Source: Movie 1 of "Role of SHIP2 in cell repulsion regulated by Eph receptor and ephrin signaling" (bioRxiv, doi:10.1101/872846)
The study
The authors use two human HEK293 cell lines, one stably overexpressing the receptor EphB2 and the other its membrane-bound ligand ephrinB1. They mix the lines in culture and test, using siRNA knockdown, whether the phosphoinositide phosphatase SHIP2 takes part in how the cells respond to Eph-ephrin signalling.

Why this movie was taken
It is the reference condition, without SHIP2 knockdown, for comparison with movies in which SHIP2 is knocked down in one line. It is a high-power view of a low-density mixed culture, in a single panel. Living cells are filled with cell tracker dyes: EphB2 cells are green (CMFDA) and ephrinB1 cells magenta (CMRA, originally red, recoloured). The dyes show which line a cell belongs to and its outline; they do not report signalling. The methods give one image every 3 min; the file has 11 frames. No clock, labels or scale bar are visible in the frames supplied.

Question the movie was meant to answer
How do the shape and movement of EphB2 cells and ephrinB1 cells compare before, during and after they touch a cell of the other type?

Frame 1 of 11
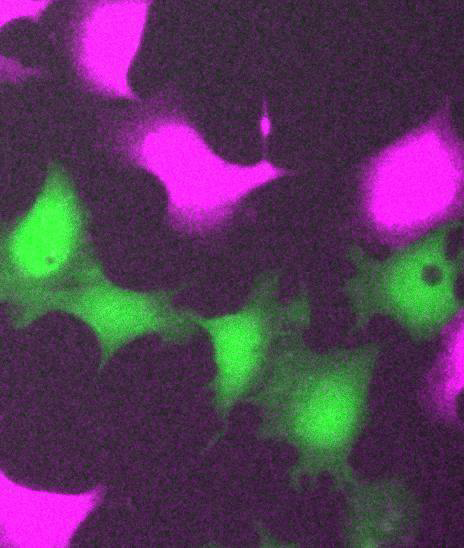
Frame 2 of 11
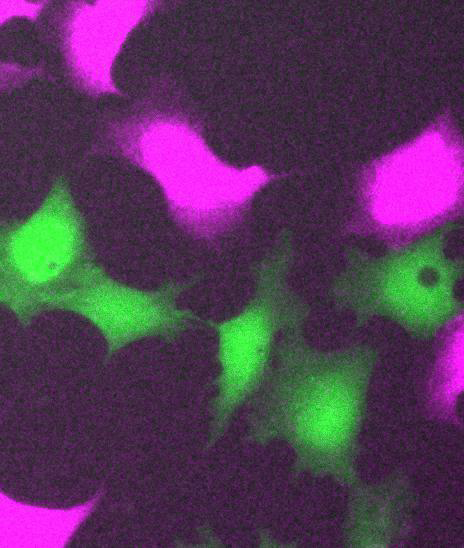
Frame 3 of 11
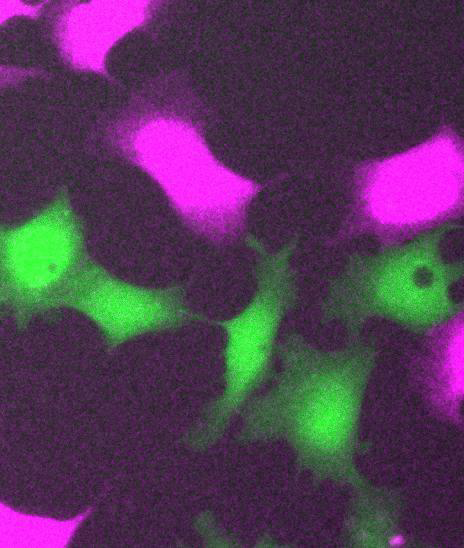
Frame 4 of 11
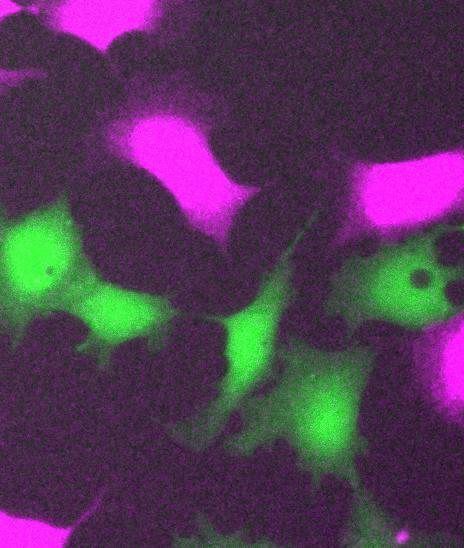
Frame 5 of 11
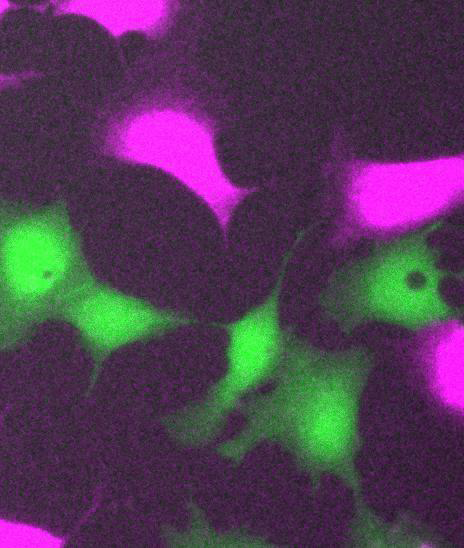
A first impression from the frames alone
An ephrinB1 neighbour clears the space ahead of the central cell before that cell leaves. Seen: in frame 1 the neighbour's tip borders the central cell's far margin. By frames 3-5 it has pulled back, leaving a thin thread. In the same interval the central cell's faint far sheet spreads into the freed space. Body translocation and rear collapse follow in frames 5-8. Inference: release from a homotypic contact may have chosen the front, with the EphB2 encounter adding only a rear cue or nothing. This is a concrete alternative to reverse ephrinB1 signalling as the sole cause of departure, and it includes a like-cell event that precedes the suspected heterotypic contact.

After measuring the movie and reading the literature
Like-type neighbour retreats before the filmed repulsion
In the one filmed event examined, a cell of the same type was already pulling back on the far side before the other-type cell reached the central cell, which then left; the order is visible, but which contact caused the departure is untested.

The test the causal claim needs, like-cell release with and without EphB2 contact over many events, cannot be run on these files. What follows is one event.

The first reader's sequence is real. The central ephrinB1 cell of Movie 1 starts beside another ephrinB1 cell. That neighbour's edge withdraws about 60 px over frames 1-5 and the gap opens from merged to 33 px, or 20 to 64 px at a stricter threshold, by frame 4. The central cell's far sheet enlarges meanwhile: 70.6 to 83.2 in a box ahead of it by frame 3, against 64-66 in an empty box. The EphB2 process is about 50, 30 and 3 px away in frames 1, 2 and 3. So like-cell release precedes visible EphB2 touch.

Several results limit the inference. The sheet already existed in frame 1 and its front advanced only 8-18 px. The opposite lobe extended towards EphB2 at the same time, and the body moved less than 2 px. Translocation and collapse of the touched lobe came afterwards, at 3.7, 13, 22 and 18 px per frame. The gap did not stay open: the cell followed its neighbour and the sheets rejoined by frames 5-7.

These favour an EphB2 trigger, but other cells in the same movie do not. Two ephrinB1 cells retreat with no EphB2 cell within 78 px in view, and two remain within about 5 px of EphB2 for all 11 frames without leaving. All four are cut by the frame edge, so their contacts are incompletely seen. I therefore cannot assign the cause.

Elsewhere, 0 of 2 departures examined had a like neighbour clearing the way. In Movie 4 a cell collapses its tail and moves about 30 px with none ahead, though its EphB2 touch is visual only. In Movie 2 the like neighbour lies behind and separates at the same time, so that case is also mixed.

The paper reports weaker homotypic repulsion but, in the passages read, not this event; Fig. 4A appears to start near frame 3, after release had begun. Taylor 2017 measured both kinds of repulsion in these lines. Wu 2019 found that removing ephrinB1 cytoplasmic tyrosines cuts heterotypic collapse from 85% to 13% and also weakens homotypic repulsion. Like-cell release is therefore not an alternative to reverse signalling, only another possible source of it.

What remains is small: in this single example, the collision chosen to illustrate repulsion was not an isolated pair, and its like-cell component came first.

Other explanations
(a) Like-cell release alone sufficient, EphB2 adding nothing, about 15%. For: order; other ephrinB1 cells retreat without visible EphB2 contact. Against: no body movement in frames 1-3, opposite lobe extending, collapse at the touched lobe.
(b) Both contacts necessary, about 15%. Fits this event; 0 of 2 departures elsewhere show a release ahead, which argues against a general requirement.
(c) EphB2 touch alone, neighbour coincidental, about 15%. For: sheet pre-existed in frame 1; Movie 4 cell has its far sheet before its tail collapses and no like neighbour ahead. Against: a check as above.
(d) Spontaneous migration with both contacts incidental, about 5%. Not excluded by n = 1.
(e) Artefact (drift, glow, saturation): rejected; flat control box, sharp concave sides, opposite movement of green and magenta.
Framing: homotypic ephrinB1 repulsion is itself attributed to reverse signalling through endogenous EphB and is greatly diminished in ephrinB1-6F. A like-cell event is not an alternative to reverse signalling, only to heterotypic contact as its source.

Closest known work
Nearest: PMC5550979, Taylor 2017 (opened). Same lines; strong heterotypic and weaker homotypic repulsion; ephrinB1 cells move away after 73-76% of contacts, similar for homotypic and heterotypic; a brief migration burst follows heterotypic activation; displacement was measured only for cells without a further collision within 20 min. Left as new: only the order, in one event, of like-cell release before EphB2 touch.
PMC6546932, Wu 2019 (opened): ephrinB1-6F loses heterotypic collapse (13% vs 85%) and homotypic repulsion; no such ordering in passages read.
PMC4761371, CIL review (opened): protrusion inhibited at contacts, formed at the free edge; surrounded cells inhibited on all sides.
PMC2913244 (abstract only): contact-dependent polarity, Rac1 activation at the free edge.

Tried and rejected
Thresholds of 82 or below fuse sheet, noise and neighbour from frame 5; several thresholds are reported and the front size depends on them (8-18 px). Whole-frame registration is dominated by moving cells. Automatic EphB2 distance in the Movie 4 event stayed at 20 px or more, so contact there was not confirmed by measurement and rests on the picture only. Movie 2 is an imperfect counterexample: the like neighbour behind the cell separates at the same time, so its departure also mixes contacts, and its EphB2 cells are siSHIP2. Other Movie 4 crops gave no clean replicate. My first draft gave the EphB2 trigger 65%; after checking the other ephrinB1 cells of Movie 1 I lowered it to 50% and changed the interpretation verdict to cannot tell.

